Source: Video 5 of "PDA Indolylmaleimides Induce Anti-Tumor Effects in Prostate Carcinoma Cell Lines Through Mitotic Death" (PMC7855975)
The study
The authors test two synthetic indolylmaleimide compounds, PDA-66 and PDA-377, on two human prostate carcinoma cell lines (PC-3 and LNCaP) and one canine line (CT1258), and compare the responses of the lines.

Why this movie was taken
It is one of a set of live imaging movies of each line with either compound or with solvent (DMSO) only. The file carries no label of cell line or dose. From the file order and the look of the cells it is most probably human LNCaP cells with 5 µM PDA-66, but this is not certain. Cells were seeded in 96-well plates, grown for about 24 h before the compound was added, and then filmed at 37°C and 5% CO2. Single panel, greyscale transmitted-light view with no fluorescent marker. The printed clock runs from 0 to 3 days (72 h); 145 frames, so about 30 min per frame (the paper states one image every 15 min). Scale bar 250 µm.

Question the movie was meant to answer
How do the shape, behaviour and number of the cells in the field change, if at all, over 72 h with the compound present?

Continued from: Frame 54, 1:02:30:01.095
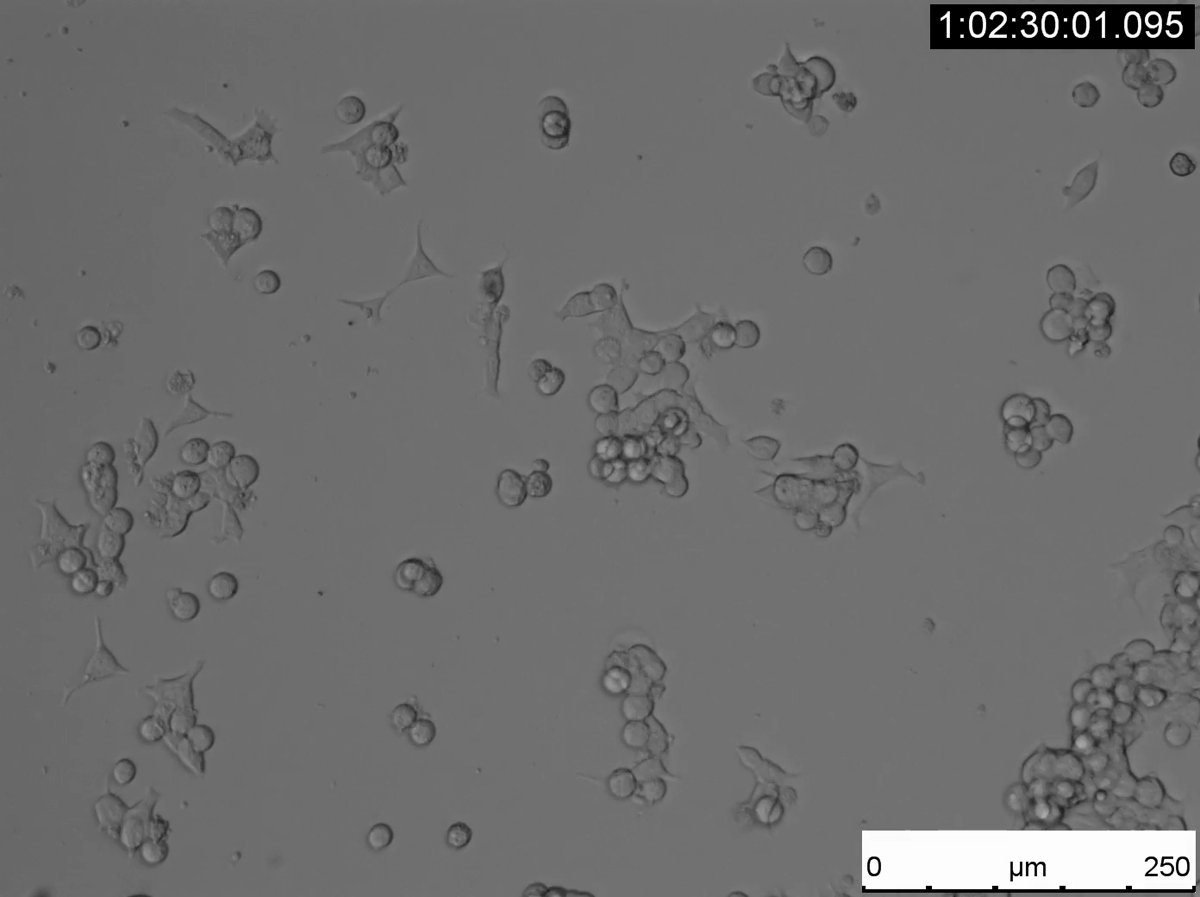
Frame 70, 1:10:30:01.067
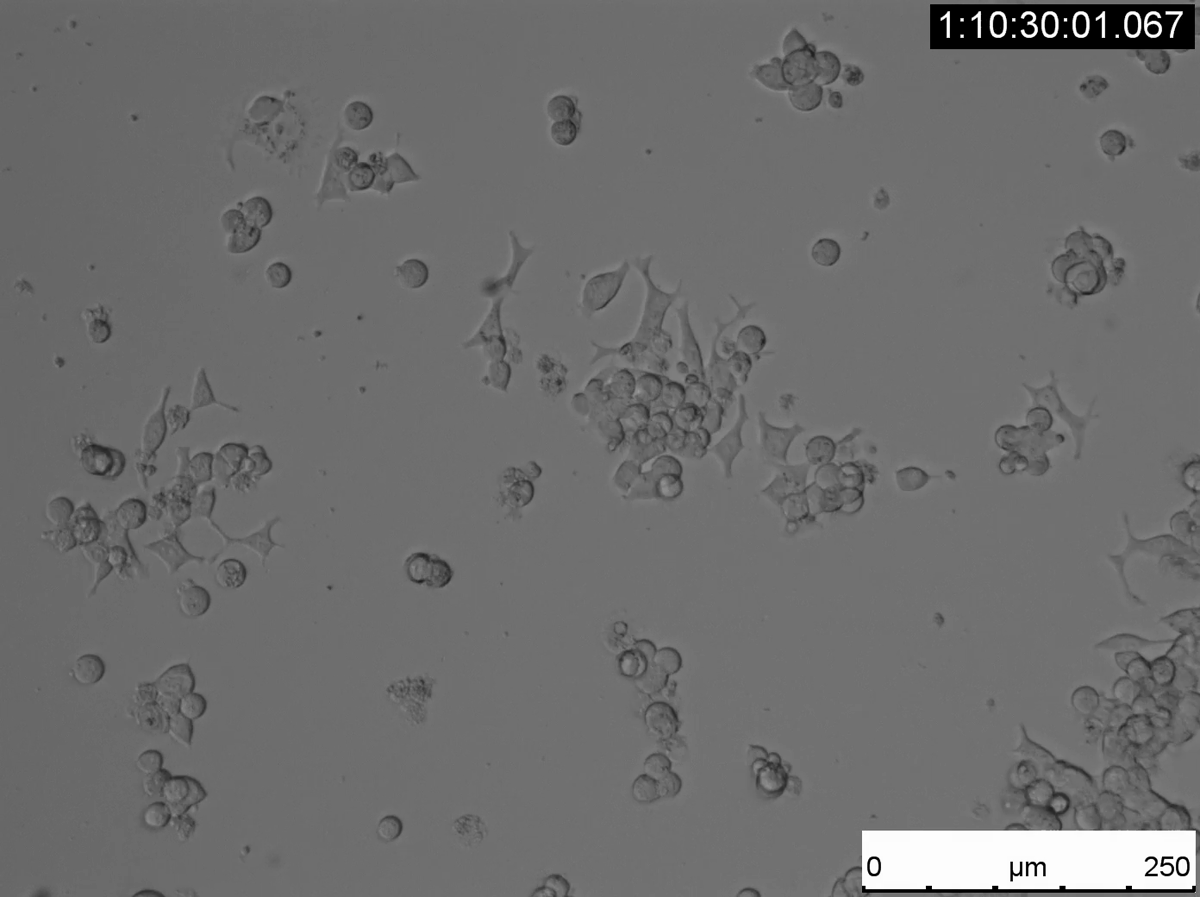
Several detached cells now die without recovering, so the recoveries I reported at 26:30 were only temporary for some of them. Near the bottom, the smooth sphere turns pale by 28:00 and stays a granular remnant. The lower-middle pair grows lobes and darkens by 28:00, pales by 30:30 and ends as a granular patch. This fits blebbing, condensation and then membrane failure, as in apoptosis with secondary necrosis. The separated pair beside the chain also becomes debris.

Blebbing is still not a verdict: a lobed group on the right-hand cluster is smooth again by 29:00.

Attached cells keep polarity and traction. That cluster sends out a flat cell, which by 34:30 is star-shaped and nearly free, and spindle cells fan out from the central colony while its core compacts. Isolated spread cells fare worse: the star-shaped cell left of the chain and the lower-left triangular cell are spheres by 30:30 and stay so. Neighbour contact may aid anchorage. Without DMSO controls, the compound's role remains open.

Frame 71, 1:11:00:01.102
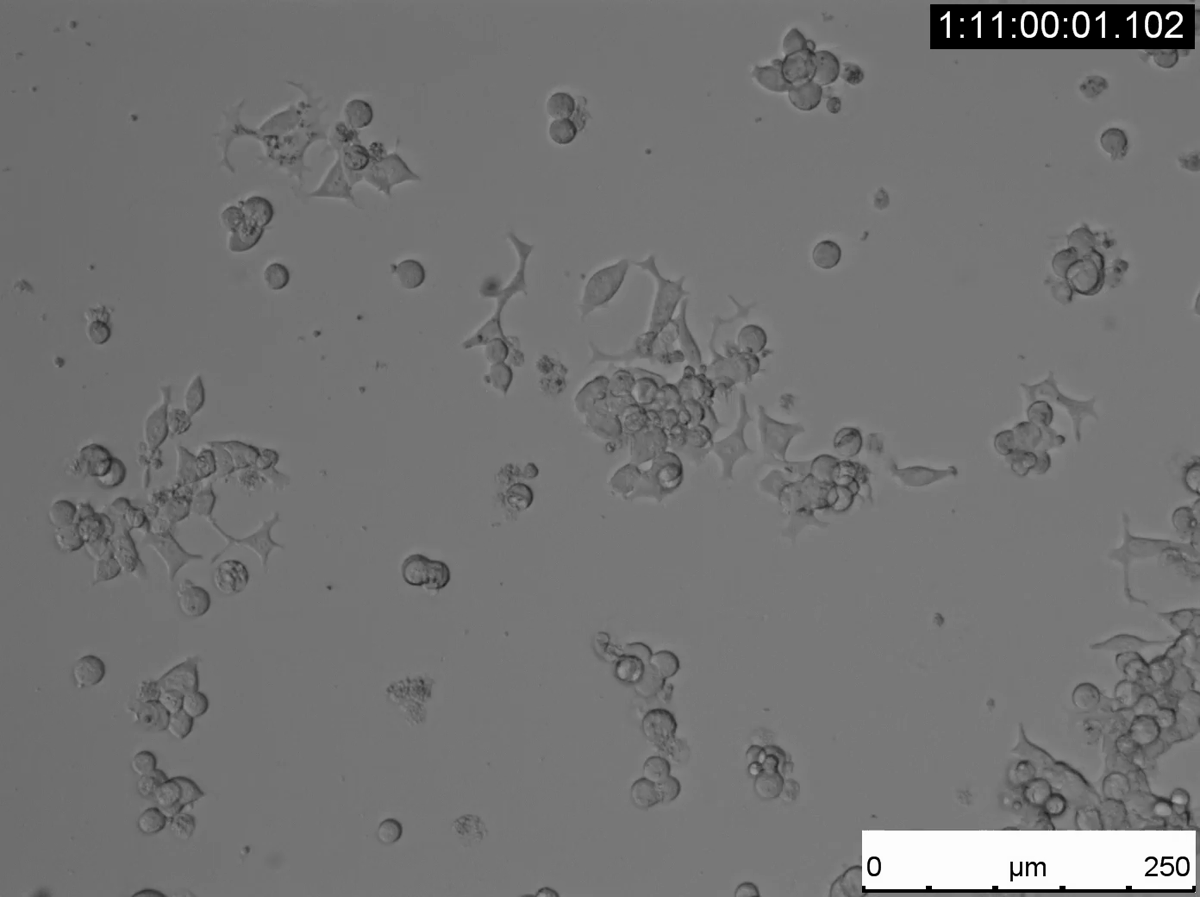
Over this half hour, cells keep exchanging spread and contracted forms with no net trend, so adhesion and polarity remain labile but functional. Beside the central satellite, the teardrop cell with a thin tail becomes a bipolar spindle, its tail thickening as the opposite end tapers, which implies new protrusion and grip at both ends. The satellite draws its cells together yet pushes a flat margin from its lower side. At upper left, the ragged cell spreads long, spiky processes again, and rounded cells at mid-left flatten into an arched strip. The triangular cell above them contracts into a narrow oval.

The sphere on the satellite's upper edge shifts by about one cell diameter and now carries a dark diagonal band. This could be a metaphase plate, but a fold or overlapping cell fits as well; only separation into daughters would establish division.

Near the lower middle, a lobed group resolves into a smooth sphere beneath several vesicle-like bodies, perhaps blebbing or rearranged neighbours, not proof of death.

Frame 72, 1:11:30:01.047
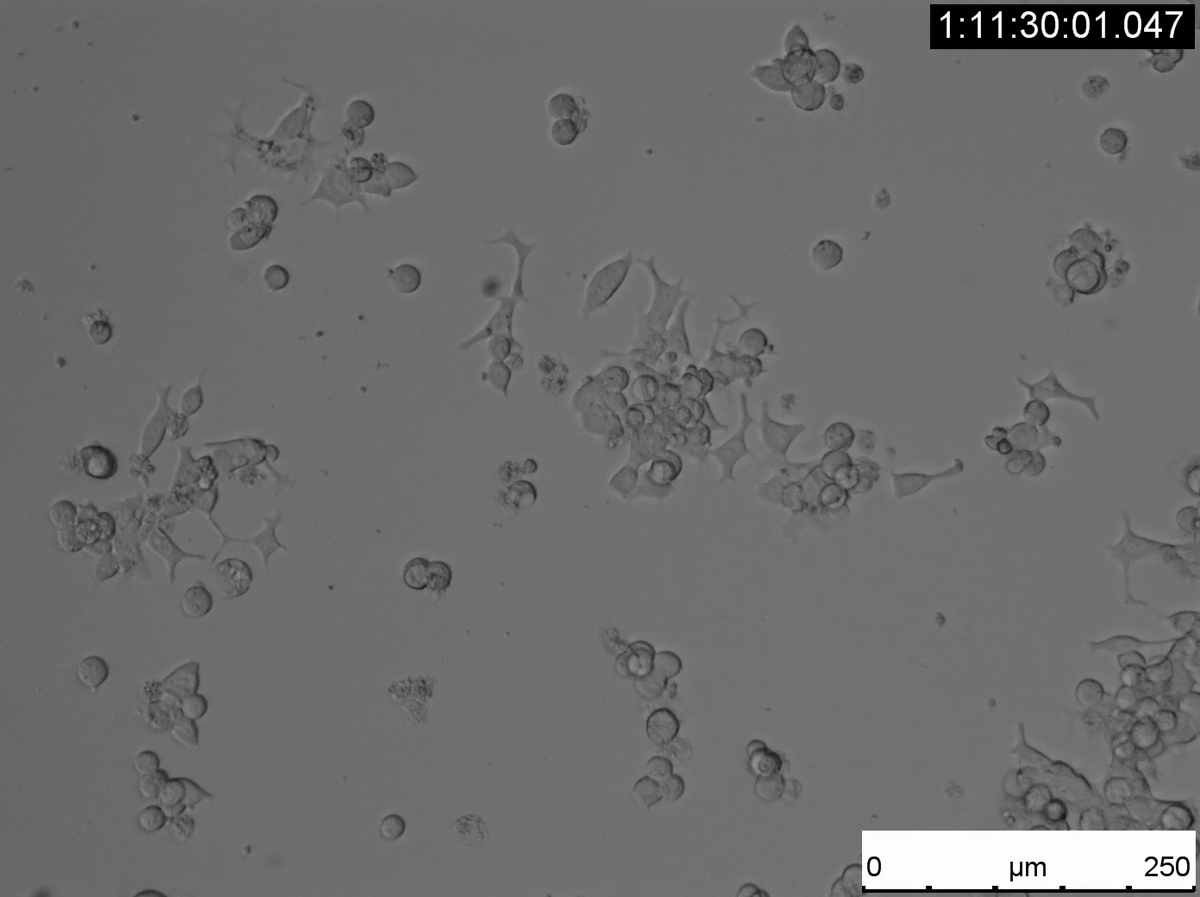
The cells keep reshaping their cortex and adhesions within half an hour, and mitosis gains no support. The sphere on the central satellite's upper edge loses its dark band and rejoins its neighbours as one smooth cell. A metaphase plate could have turned out of view, but no daughters appear, so a fold or overlapping cell is now likelier.

The bipolar spindle cell beside it becomes asymmetric: the end facing the satellite broadens into a flat, angular margin, while the far end narrows to a tail with a knob. This suggests actin-driven protrusion at a new front and a still-anchored rear, so polarity can be reset quickly.

In the lower-middle group, the vesicle-like bodies give way to a compact, dark-rimmed body above the sphere, consistent with bleb retraction or neighbours moving together. Conversely, one edge cell of the right-hand cluster breaks into small dark lobes, while a lobed neighbour below smooths. At upper left, an angular cell contracts to a lens as its neighbour spreads. None of this establishes death.

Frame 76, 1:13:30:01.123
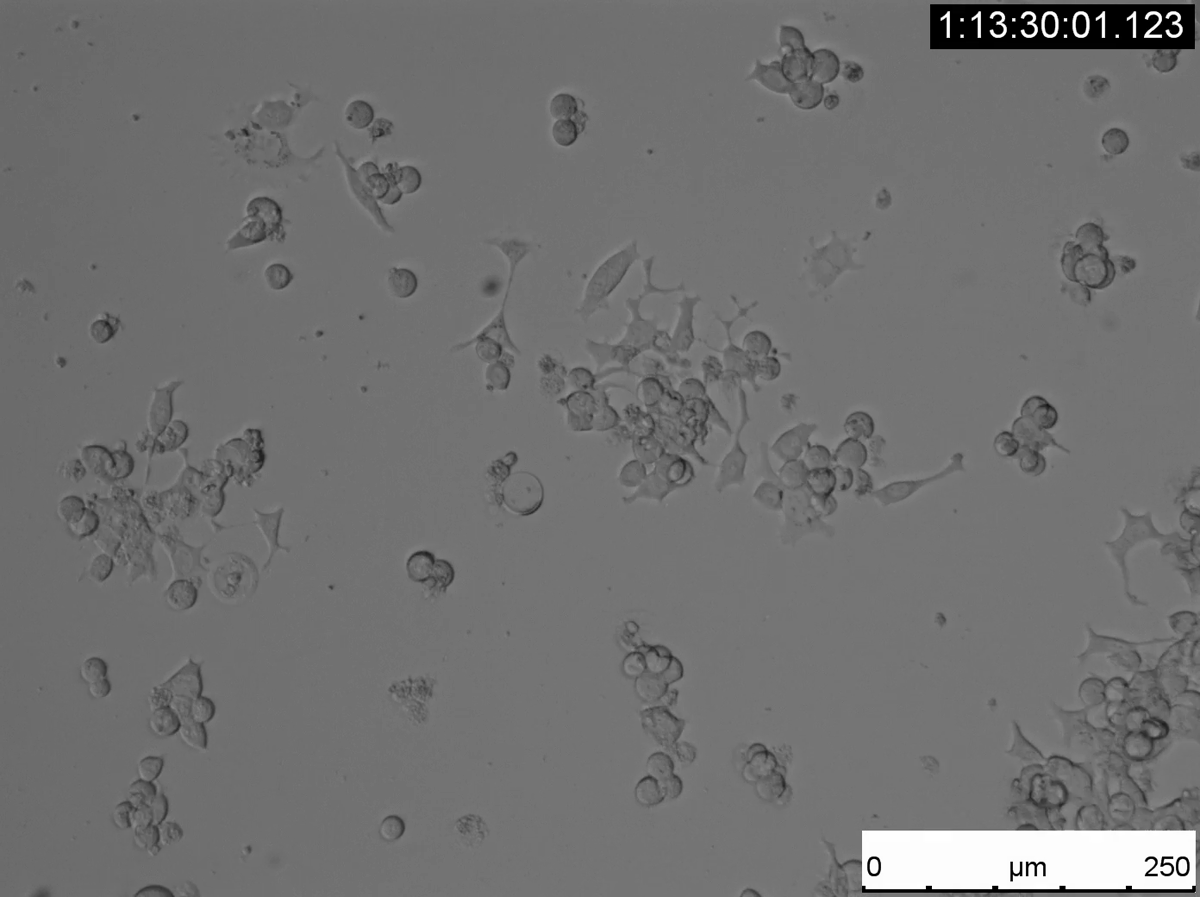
Attachment remains reversible, but two cells now seem to be losing control of volume or cortex. Beside the lower-middle debris-bearing group, a compact sphere clears and enlarges from 36:00, is almost transparent by 36:30, and has ballooned from about 19 to 31 µm across by 37:30. In the lower-left colony, a large rounded cell gains a wide pale rim around a granular core. Water influx through a failing membrane, or one giant bleb lifting off the cortex, would explain both; this suggests oncotic or secondary necrosis more than classic apoptotic shrinkage, but rupture is not seen.

Detachment is still no death sentence: the isolated sphere right of the central colony flattens into a thin, spiky cell within half an hour, by 37:00. Conversely, the star-shaped cell on the right-hand cluster shortens, then rounds into the group by 37:30.

At lower left, one sphere becomes two smaller, unequal bodies between 37:00 and 37:30. This could be cytokinesis, but a large bleb fits too; persistence of two separate cells would help decide.

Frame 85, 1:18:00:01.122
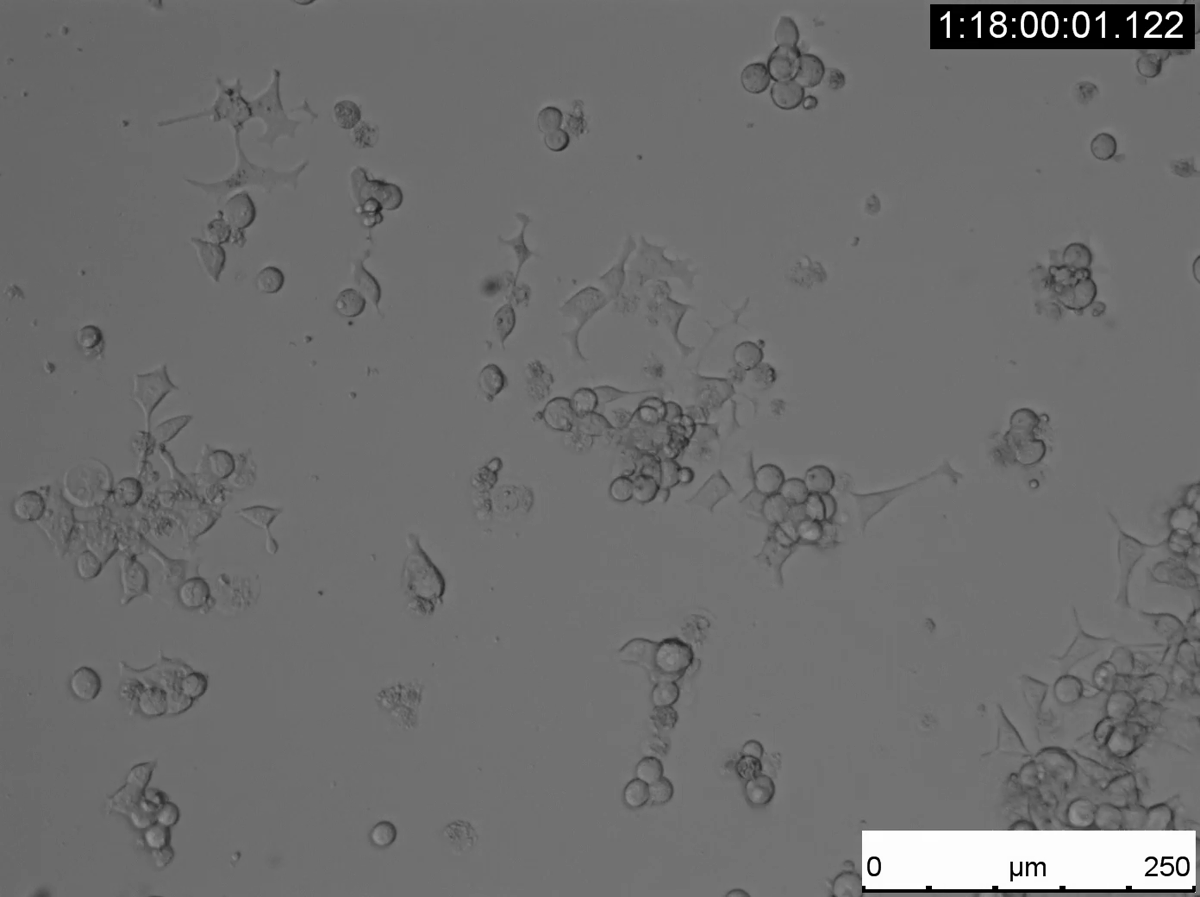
Membrane failure now completes in the two swollen cells. The balloon beside the debris-bearing group collapses within half an hour to a pale, granular ghost by 38:00 and stays so, while the pale-rimmed cell at lower left is a granular patch by 42:00. Osmotic swelling followed by rupture fits better than a retractable bleb, whether as primary oncosis or secondary necrosis. Another pale, enlarged cell in that colony may be following.

The spiky cell right of the central colony dies differently: it narrows by 39:00, contracts into lobes by 40:00, darkens, then fades to a granular remnant by 42:00. Apoptosis is likely, and recent spreading evidently did not guarantee survival.

Survivors keep remodelling. At upper left, the granular cell is one flat body with granules throughout until 41:00, yet at 41:30 it is two granular bodies joined by a thin bridge. It never rounded, so this is not an ordinary mitosis; opposing traction may be pulling a large cell apart, though a hidden neighbour cannot be excluded. A debris-bearing round pair becomes a teardrop-shaped body, and the central satellite packs into spheres. The unequal lower-left bodies are one sphere by 39:00, so my possible cytokinesis was more likely a bleb, though failed cytokinesis cannot be excluded.

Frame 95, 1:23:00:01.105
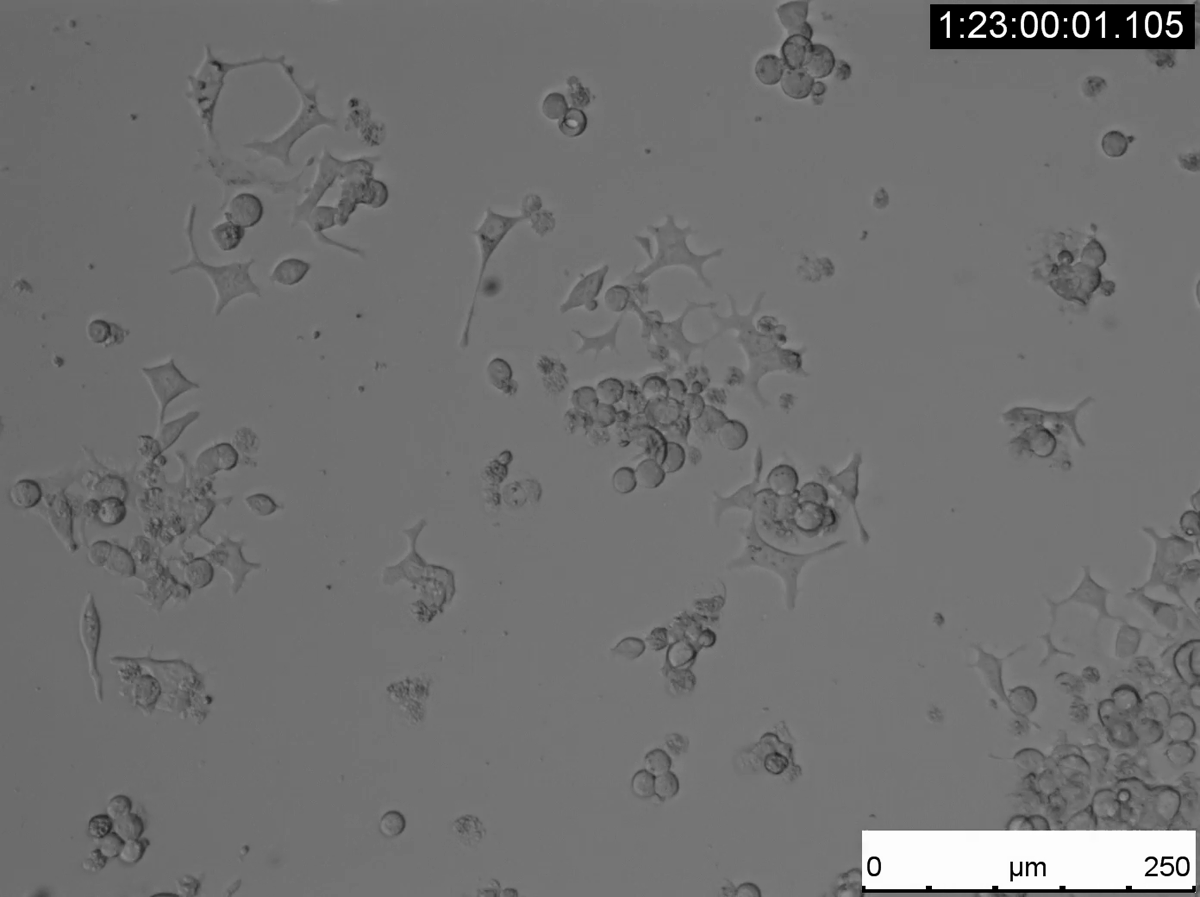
Spreading regains ground in many surviving cells. The isolated lower-left sphere tapers to a lens by 43:30 and is a spindle from 44:30, so long rounding away from neighbours need not end in death or permanent detachment; this weakens my suggestion that neighbour contact protects anchorage. At upper left, the two granular bodies stay joined by a lengthening bridge, and a curved, thin cell nearby becomes star-shaped by 47:00. The rounded group right of the central satellite puts out a flat, branched cell.

Around the satellite, adhesion and traction reorganise: an angular neighbour joins its left side, and the cell beneath spreads into a broad sheet cupping the spheres. The right-hand cell keeps its long process until 45:00, then retracts it within half an hour, probably by rear release and actomyosin contraction.

Damage continues locally. The lower-middle group breaks into small dark bodies, and the trio near the bottom becomes a granular patch around one dark-rimmed body; apoptosis is likely, though earlier blebs recovered. The pale lower-left cell can no longer be traced, and no division is clear.

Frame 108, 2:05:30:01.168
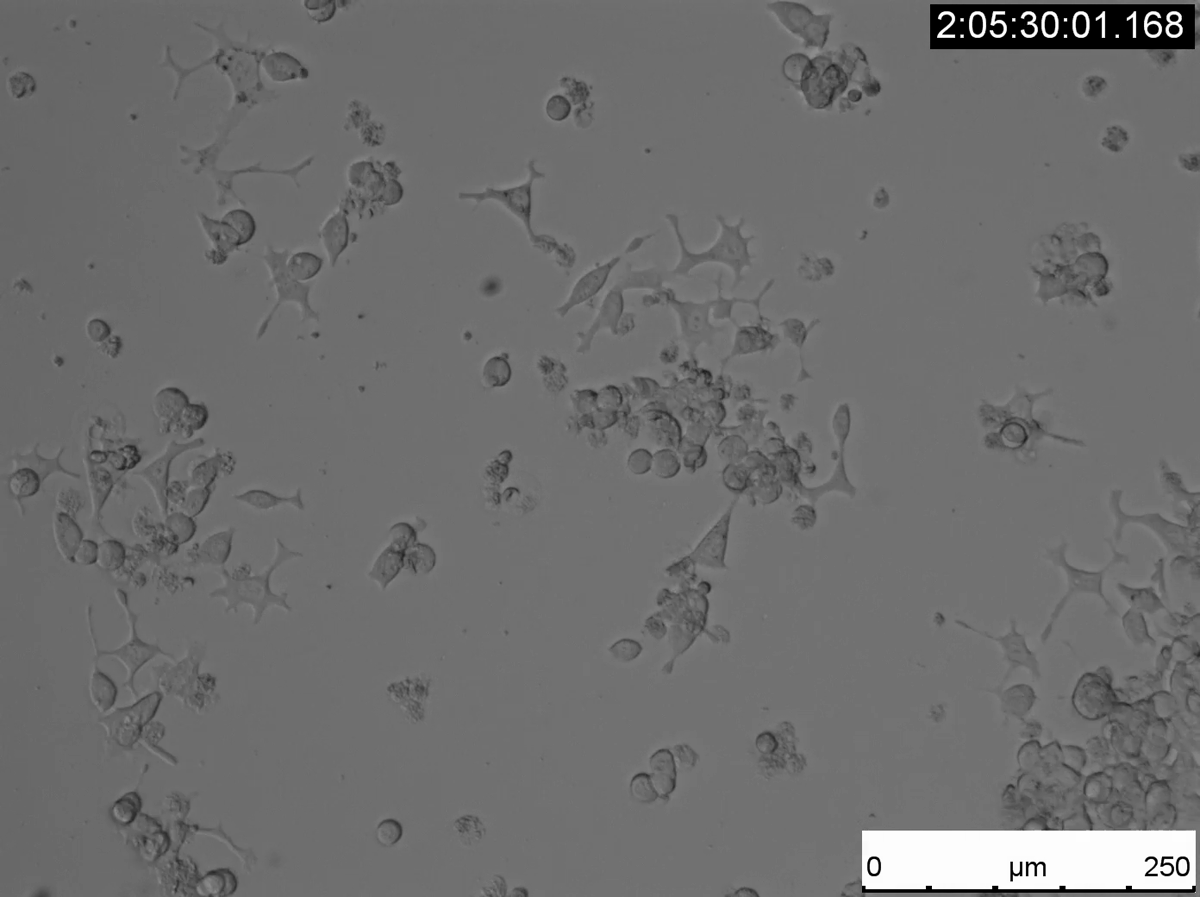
Adhesion and contractility now hold cells under tension, and the central satellite shows it best. The broad cell cupping the spheres peels away by 49:00 and stretches into a spindle on a thin tether by 51:30. Its far arm then retracts, leaving a triangular cell between satellite and lower-middle group by 53:30. Release of the distal adhesion under actomyosin pull probably explains this. The satellite meanwhile packs against the central colony, and its right-hand cell becomes dumbbell-shaped.

The lower-middle group has a flat, tapering cell from 48:00, so my reading of likely apoptosis cannot apply to all its members.

Membrane failure claims another cell. In the debris-bearing round pair at the top, one member, cleared by 47:30, balloons from about 18 to 27 µm by 49:00, fades, and collapses to a dark shred by 52:30 while its partner stays smooth. Blebbing again divides in outcome: the sphere beside the large aggregate is lobed at 49:00 but smooth by 51:30, whereas the isolated upper-right sphere that had recovered earlier turns lobed by 50:00 and stays granular, probably dead. A sphere shed by the satellite also turns granular.

Left of the lower-middle group, a spread form contracts by 51:30 and shows three bodies by 52:30. It already carried other bodies, so separation of neighbours is likelier than division.

